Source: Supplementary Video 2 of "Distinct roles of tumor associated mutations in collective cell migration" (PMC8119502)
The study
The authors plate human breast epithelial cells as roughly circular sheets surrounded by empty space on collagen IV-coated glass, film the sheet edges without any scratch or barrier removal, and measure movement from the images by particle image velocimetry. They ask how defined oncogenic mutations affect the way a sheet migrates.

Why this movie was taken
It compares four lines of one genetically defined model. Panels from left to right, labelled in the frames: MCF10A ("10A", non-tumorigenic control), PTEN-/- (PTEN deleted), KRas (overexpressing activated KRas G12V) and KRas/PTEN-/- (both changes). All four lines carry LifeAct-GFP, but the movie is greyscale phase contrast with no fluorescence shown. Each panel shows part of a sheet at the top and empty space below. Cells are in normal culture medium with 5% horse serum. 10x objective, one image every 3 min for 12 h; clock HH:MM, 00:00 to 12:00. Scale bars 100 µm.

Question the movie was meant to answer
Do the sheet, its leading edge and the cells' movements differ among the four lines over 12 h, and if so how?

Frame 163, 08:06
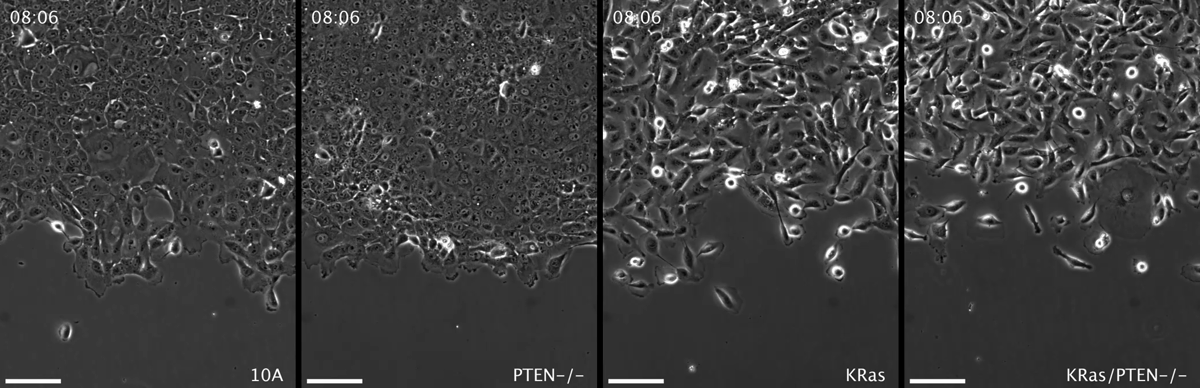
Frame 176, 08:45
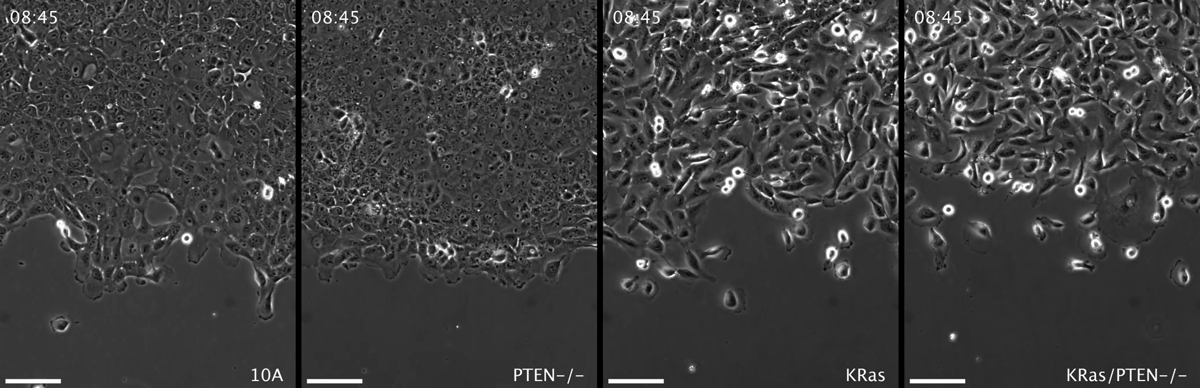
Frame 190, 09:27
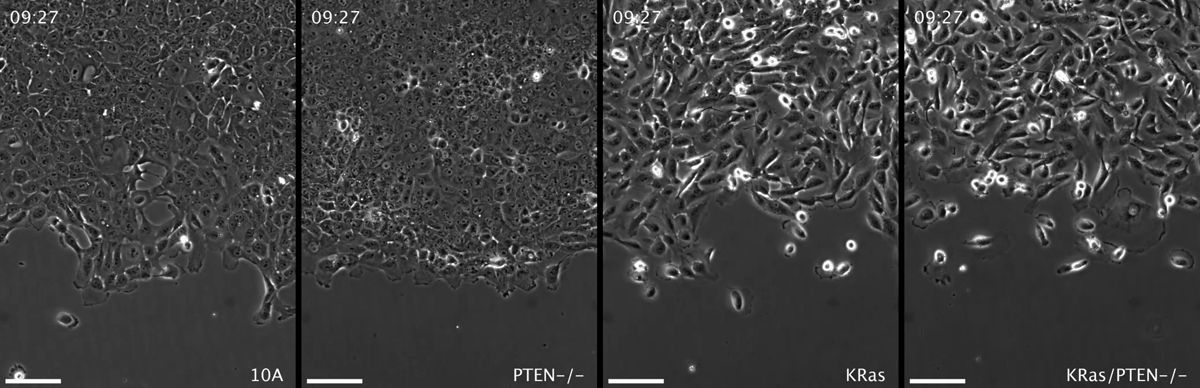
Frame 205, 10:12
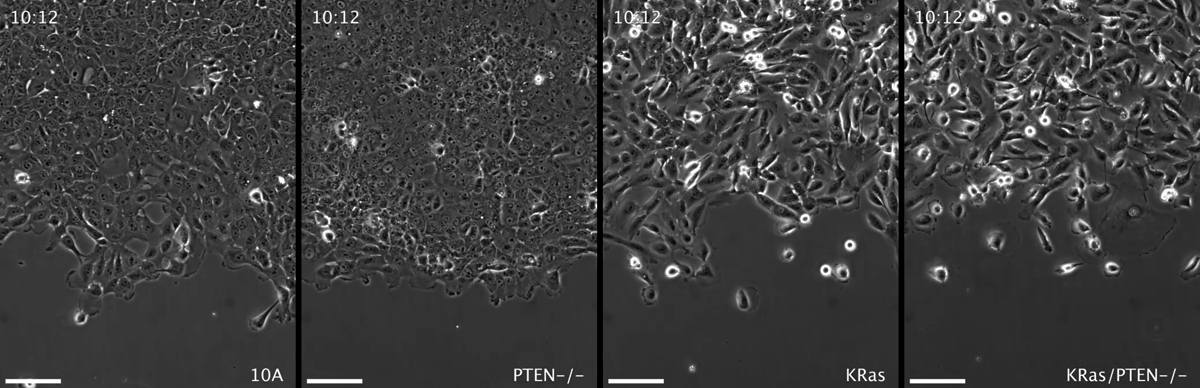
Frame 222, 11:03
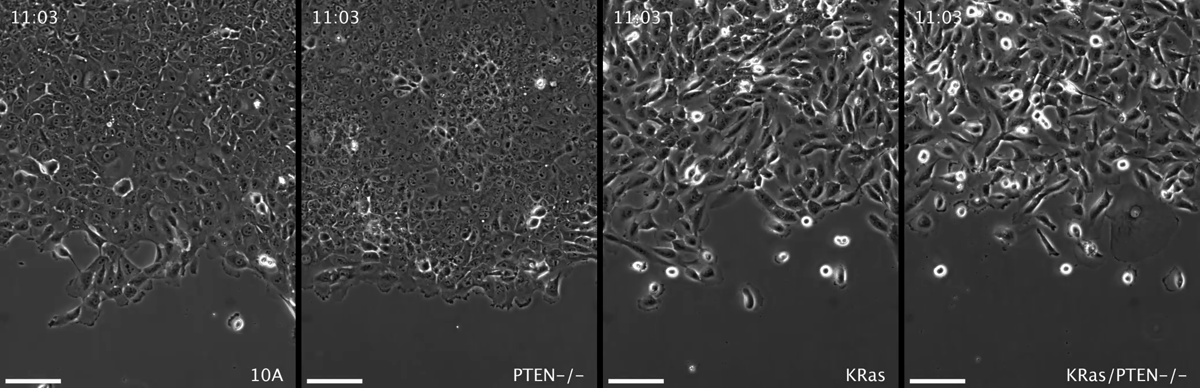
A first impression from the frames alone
A KRas cell stays round for about three hours before it divides. Seen: this cell still has a ruffled fringe at 07:51-08:06. It is a clean phase-bright sphere by 08:33 and stays so in every sheet to 11:18. It looks elongated at 11:39 and is a touching pair at 11:57. A nearby outlier is round by about 08:54 and becomes a pair at about 10:36. Established: unperturbed mitosis in cultured epithelial cells usually takes about an hour or less. Inference: either mitosis is delayed (spindle checkpoint, poor cortical tension or confinement) or the cell rounds in interphase through weak adhesion and enters mitosis much later. The notes call such cells undivided, then divided, but never point out the length of the round phase. The two explanations have different consequences: chromosome missegregation in one, loss of migration time through poor adhesion in the other.

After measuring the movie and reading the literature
Long-round KRas cell: two phases, not three hours
A cancer-gene-carrying breast cell that seemed to wait three hours as a ball before dividing was, for the first half, rounded but still ruffling and irregular, and then a complete ball for about an hour and a half to two hours, which is long but not unique among dividing cells in the same film.

Two tests this claim needs could not be run: a cell-cycle marker, and isolated control cells filmed through their whole round phase. What follows is therefore about shape and timing in one field per line.

The first reader noticed a KRas cell just outside the margin that looked like a clean sphere from 08:33 until it divided near 11:45. At 3-min resolution it is one cell, never replaced and never fully respread, and it divides at frames 234-236. But it is not a clean sphere for three hours. Until about frame 168 it has a ruffled fringe; at 170-180 it has little visible fringe but its bright ring has a gap; from 180 to 194 it is comma-shaped or oval. The ring closes at frames 199-205. The closed sphere lasts 90 to 120 minutes at most thresholds.

Of its neighbours, one rounds, ruffles again and is then compact for about 72 minutes, one takes 90-96 and one about 51. Over the field, 28 KRas divisions have a median of about 45 minutes and 35 KRas/PTEN-/- divisions 33; 5 and 3 reach 75 minutes, no significant difference, and by eye these are upper limits. The cell lies in a long tail.

Two KRas cells show why the fringe matters. One was round with moving ruffles for over two hours, lost them near frame 97 and divided at 110; another stayed round for about two hours and flattened with no cleavage seen. So round is not the same as mitotic. Yet the long fringed phase preceded division in only 2 of 7 KRas cells followed frame by frame. A poorly spread interphase cell followed by a somewhat slow mitosis is the best reading, inferred only.

The cause of the slow part cannot be told. Less crowded cells stayed spheres longer (rho about -0.4), and a margin 10A cell in Video 1 took 66-72 minutes. Against isolation, two long cases lie inside the KRas sheet and two margin 10A cells in this movie took 33 and 36 minutes. Against KRas, most KRas divisions are not long.

The paper says only that cells proliferate; Figs 1-4 and the supplement text and page 6 time no mitosis; the other supplementary pages were not viewed. Nearest known is KRAS-induced mitotic delay in HeLa, 50 to 95 minutes; interphase rounding after de-adhesion is also known. New here is only their order in a few MCF10A KRas cells.

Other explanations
1. All 3 h is mitotic arrest. For: no respreading, cell divides. Against: ruffles, ring gap, comma/oval shape up to 194-200; brightness step at 199-205. About 15%.
2. Interphase sphere, mitosis only in the last 30-45 min. For: de-adhered interphase cells can become spheres (PMC10165398). Against: no shape or ring change at frames 205-230 marking a later entry, a weak argument in phase contrast. About 15%.
Causes of the long clean phase (not tested by this movie):
3. KRas-driven mitotic delay. For: known in HeLa; two long spheres inside the KRas sheet; margin 10A cells of 33 and 36 min in the same movie. Against: only 4-5 of 28 KRas divisions are >=75 min, median about 45; few controls; 10A rings are harder to detect; MCF10A with HRas shows no timing change under soft gel. About 30%.
4. Isolation or weak adhesion. For: crowding correlation, a Video 1 margin 10A at 66-72 min and isolated 10A >=48-54 min. Against: 87- and 96-min in-sheet cases, short margin 10A cells, D at 51 min at the margin, crowding hampers detection. About 25%.
5. Phototoxicity. For: light prolongs mitosis. Against: phase contrast, no fluorescence acquisition described in passages read; weak time trend (rho 0.32, p=0.11; 0.00). About 10%.
6. Ordinary cell-to-cell spread or individual spindle error: about 35%.
7. Identity swap or repeated frames: excluded.

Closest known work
Nearest: PMC4944194 (opened in passages): KRAS G12D in HeLa lengthens NEB-anaphase from mean 50 to 95 min, MAPK dependent. Same: oncogenic KRas, similar length of long divisions. Differs: HeLa, H2B marker, whole-population shift; here a minority tail without a marker.
PMC7063569 (opened in passages): HRas V12 MCF10A round more in mitosis; no timing change under soft gel; faster than control under stiff gel. Same parent line; different Ras; speaks against a general Ras delay.
PMC7614879 (opened in passages): HRas V12 MCF10A severs retraction fibres and alters mitotic exit. Same line and adhesion theme; does not report waiting time in the passages read.
PMC10165398 (opened in passages): interphase HeLa cells round on de-adhesion much as mitotic cells do. Enzyme-induced, no later mitosis.
PMC10620154 (opened in passages): light-induced prolongation of mitosis.
PMC4980451, PMC5716712: openings only.
Left as new: the order 'ruffled round, then closed sphere, then division' in a few spontaneous KRas MCF10A cells; small.

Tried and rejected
- Dark-pixel fringe count as start marker: contaminated by neighbours, dropped.
- KRas v KRas/PTEN-/- (p=0.0002): p=0.055 with equal minimum duration; not claimed.
- More long spheres in KRas than KRas/PTEN-/-: p=0.45 (>=75), 0.65 (>=90).
- Slowing late in the film: rho 0.32, p=0.11; 0.00, p=0.98.
- The 165-min track as a long mitosis: ruffles until the 90s.
- 10A and PTEN-/- as matched controls: a lower threshold added few divisions and some debris or migrating cells. The short margin 10A cells (33, 36 min) go against isolation alone.

